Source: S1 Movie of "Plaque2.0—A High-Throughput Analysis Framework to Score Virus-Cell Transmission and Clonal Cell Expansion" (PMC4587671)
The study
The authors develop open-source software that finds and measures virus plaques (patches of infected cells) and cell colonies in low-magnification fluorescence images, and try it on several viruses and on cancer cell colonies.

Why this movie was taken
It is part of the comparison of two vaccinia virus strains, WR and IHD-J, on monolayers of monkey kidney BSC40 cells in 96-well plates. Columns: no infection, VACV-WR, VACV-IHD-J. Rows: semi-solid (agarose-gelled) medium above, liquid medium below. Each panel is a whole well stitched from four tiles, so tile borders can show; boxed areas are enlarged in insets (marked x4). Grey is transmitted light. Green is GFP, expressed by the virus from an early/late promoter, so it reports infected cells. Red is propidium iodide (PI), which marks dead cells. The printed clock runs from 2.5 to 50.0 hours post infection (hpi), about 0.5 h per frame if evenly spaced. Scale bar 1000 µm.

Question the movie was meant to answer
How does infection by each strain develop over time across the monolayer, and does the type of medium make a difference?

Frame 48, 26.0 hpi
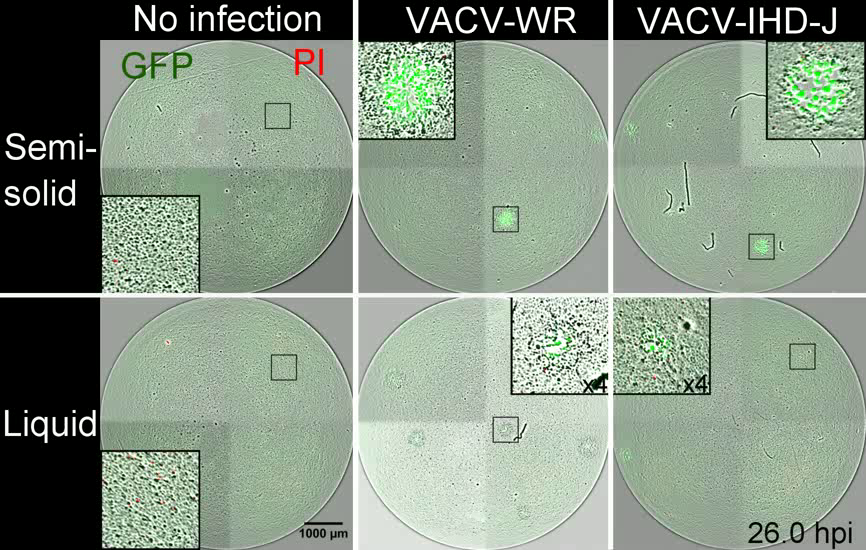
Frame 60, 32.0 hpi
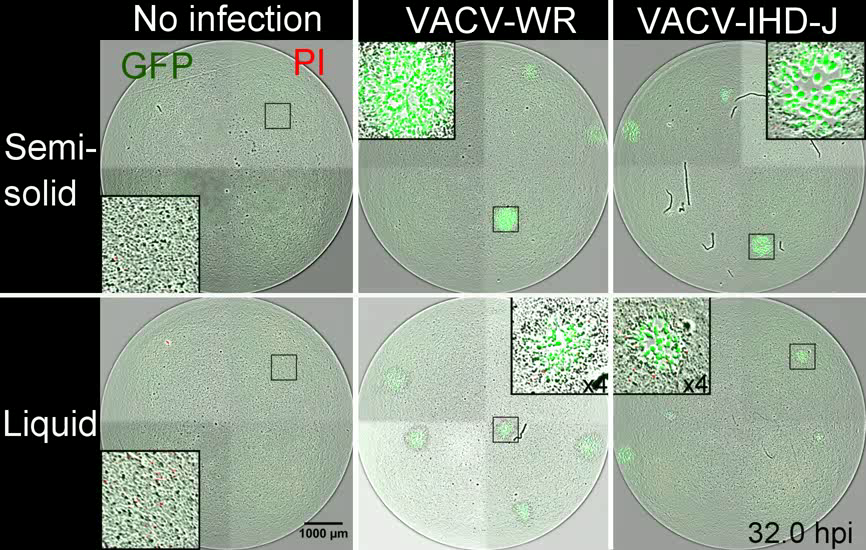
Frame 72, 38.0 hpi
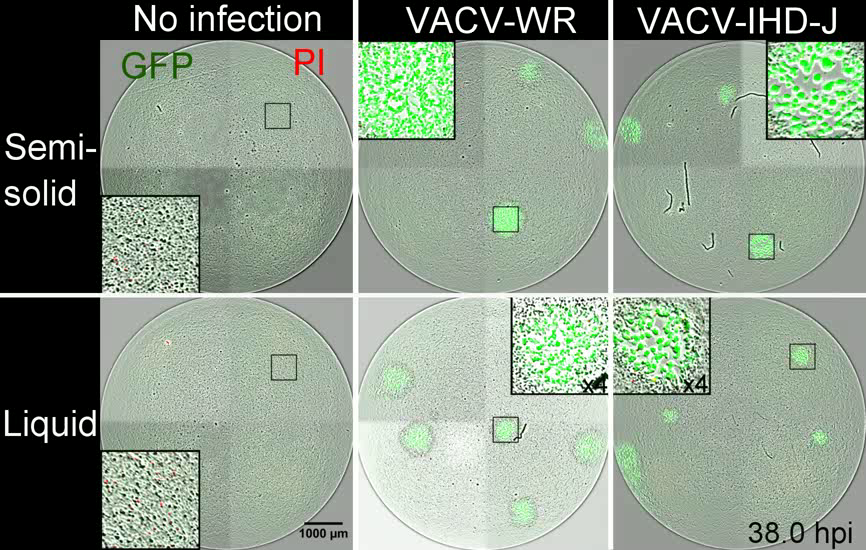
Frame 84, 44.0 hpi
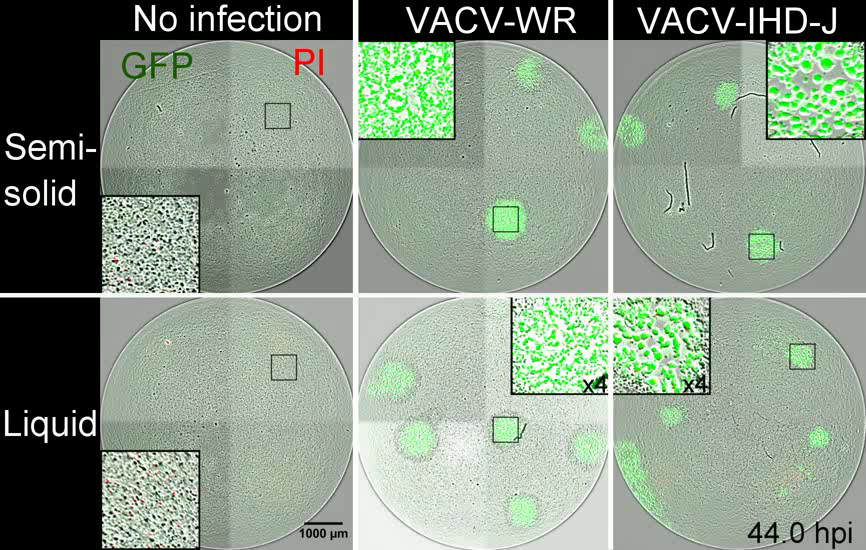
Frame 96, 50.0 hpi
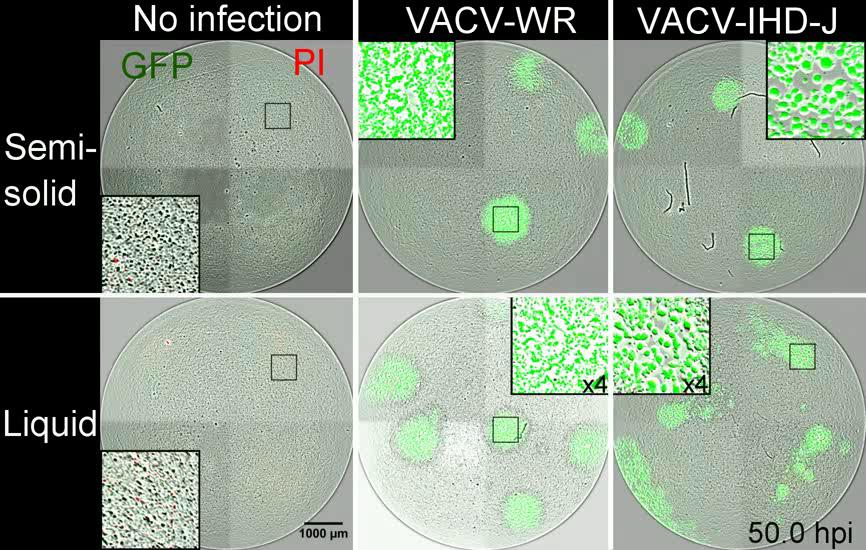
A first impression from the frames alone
Onset of long-range IHD-J spread does not follow the age of the focus. Seen: the boxed focus is the oldest IHD-J focus recognised in this well (weak GFP by about 18.5 hpi), yet it shows side satellites only from about 42 hpi. The side-wall focus is recognised at about 26 hpi and already elongates from about 35 hpi. The focus near the opposite wall becomes recognisable late, around 32-33 hpi, and gets satellites at about the same time as the boxed one. The mid-well focus follows at about 46 hpi. Known: IHD-J releases many enveloped virions, and comets are usually explained by release plus convection. Inference: if release began a fixed time after infection and flow were uniform, the oldest focus should have led. Local flow near the wall, the chance landing of virions, or a shared change in the medium, such as a flow event some hours before 42 hpi, may set when satellites appear. GFP detection at the well edge is uneven, so true founder ages are uncertain.

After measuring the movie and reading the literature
Magnified patch was wrongly taken as oldest
The main argument that long-range vaccinia spread ignores the age of the parent patch fails, because one patch only looked oldest through a four-fold inset and the truly oldest of the four was also first to scatter new patches; one younger patch did scatter earlier than its age predicts, and four patches are too few to say why.

What cannot be concluded comes first. Whether parent age sets satellite timing needs more than four founders in one well: the true pairing of founder and satellite times ranks only 2nd to 4th of 24 shuffles. Flow, virion release and landing were never imaged, so cause is untested.

Vaccinia IHD-J sheds many free virions, so in liquid a patch seeds satellites and forms a comet. The first reader argued that onset ignores parent age, because the boxed focus looked oldest but did not seed first.

That leg fails. S2 Movie shows the same well as GFP intensity, so founders can be compared at one magnification. The left-wall focus leads the boxed one at 6 of 6 sizes (16 px: 22.5 against 27.5 hpi) and at 3 of 3 thresholds. Only the boxed focus has a x4 inset, where it reaches 4 px at 15.5 h against 22.5 h in the panel; matching real area (64 inset px, 23.5 h) removes the head start. The wall focus, oldest of four, is also first to seed: tail signal reaches 16 px at 33.5 h, then 41.5 (boxed), 41.5 (right) and 48 h (mid).

A second leg survives. The right focus is 3.5-5 h behind boxed at 8-64 px yet starts its tail at the same time. Size-matched median delays from 47 peaks are 16.0 (wall), 16.0 (boxed), 12.5 (right) and 16.5 h (mid). Across 24 settings the right focus is always shortest, and matching on founder size lowers the SD of timing from 3.2-3.5 h to 1.45-2.04 h. So age probably contributes, but the delay is not constant. Two measurements disagree with my founder order: S1 green excess puts boxed before wall at one cut, and radial extrapolation puts mid before boxed; both are less reliable, for reasons given.

A shared disturbance would fit two of four founders (boxed and right) but not wall or mid. No jump was specific to this well. Local flow clearly varies, since tails point in different directions. In gel, 0 of 3 IHD-J founders formed a tail, including one close to the wall.

The source paper reports comets, satellites, convection and population onset near 30 hpi, release from about 15 hpi, and one comet with a comparable lag. Infectio models the same mechanism with uniform flow. No per-focus delay appears in what I read. The main finding is a magnification artefact; the remainder is one pair of foci.

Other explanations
1. Shared disturbance before 42 h. For: boxed, right-down and right-side signal appears within 37.5-43.5 h, so 2 of 4 founders are near-synchronous; this also fits their unequal delays. Against: the wall (27.5-34 h) and mid (47 h) onsets are not synchronous, so 2 of 4 do not fit; no image shift above 0.1 px, and the low-correlation frames recur in the mock and WR wells. Movie alignment could hide a shift and flow is invisible. 0.1.

2. Local flow sets timing. For: the tails point in different directions and could explain the early right focus. Against: the wall focus is also the oldest, and its median delay is within about 0.5-2.5 h of boxed. As main cause of timing 0.15; as modifier likely. Untested.

3. Chance landing or variable release. Probably explains part of the residual; satellites per founder are few (3-22). As main cause 0.15.

4. Some satellites are late founders. Possible for isolated peaks: 4 of 47 lie more than 2.5 mm from the assigned parent, and the dot at 27.5 h is unassigned. Does not explain dense one-sided tails.

5. Wall reflection makes the wall focus look older. Against: lead at 3 of 3 thresholds. About 0.1.

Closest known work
Nearest opened: PMC4863613 Infectio (passages). It models IHD-J comets as cell-to-cell growth plus cell-free virus in an assumed uniform 0.5 um/s flow, compared with this group's VACV data, and says the velocity field is hard to estimate. Same: mechanism and satellites. Different: no per-focus onset against founder age in the passages read.
PMC4587671 (opened; source): same well, comets, satellites, convection; no per-focus delay.
Left as new: only a residual of a few hours between one pair of foci in one well.
Not opened, abstracts in search only: PMC3709573 (superinfection repulsion and local spread), PMC10269806 (ISG15 and IHD-J virion dissemination), PMC7449217 (cell-free versus cell-associated adenovirus).

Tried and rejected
- Radial back-extrapolation of birth: intercepts wall 13.3, mid 18.2, boxed 21.0, right 25.3 h. Wall is still oldest, but mid comes out older than boxed, and the mid focus, last to seed, then goes against age order. Not used as primary because it depends on the chosen half-plane and centre and the fits extrapolate far; reported as contrary evidence.
- Green-excess timing in S1: false early crossings at 2.5 h for 3 of 4 foci from colour compression; on the higher cut (20) it gives boxed 30.5 before wall 32.5 h, against my order. I rely on the S2 intensity map instead.
- Scale-bar detection failed; distances use about 26 um/px read from the printed bar.
- First registration script failed, repeated; near-zero shifts may reflect prior alignment.
- Controls: ctrl1 region stayed at zero; ctrl2 and ctrl3 gained tens of pixels only late. WR liquid has a few small patches at 50 h, so small satellites are not exclusive to IHD-J. Small extra components in the gelled IHD-J well lie within the boxed plaque and are cut by the box mask.
- The mid focus has only 3-4 counted satellites and its tail is partly behind the inset.

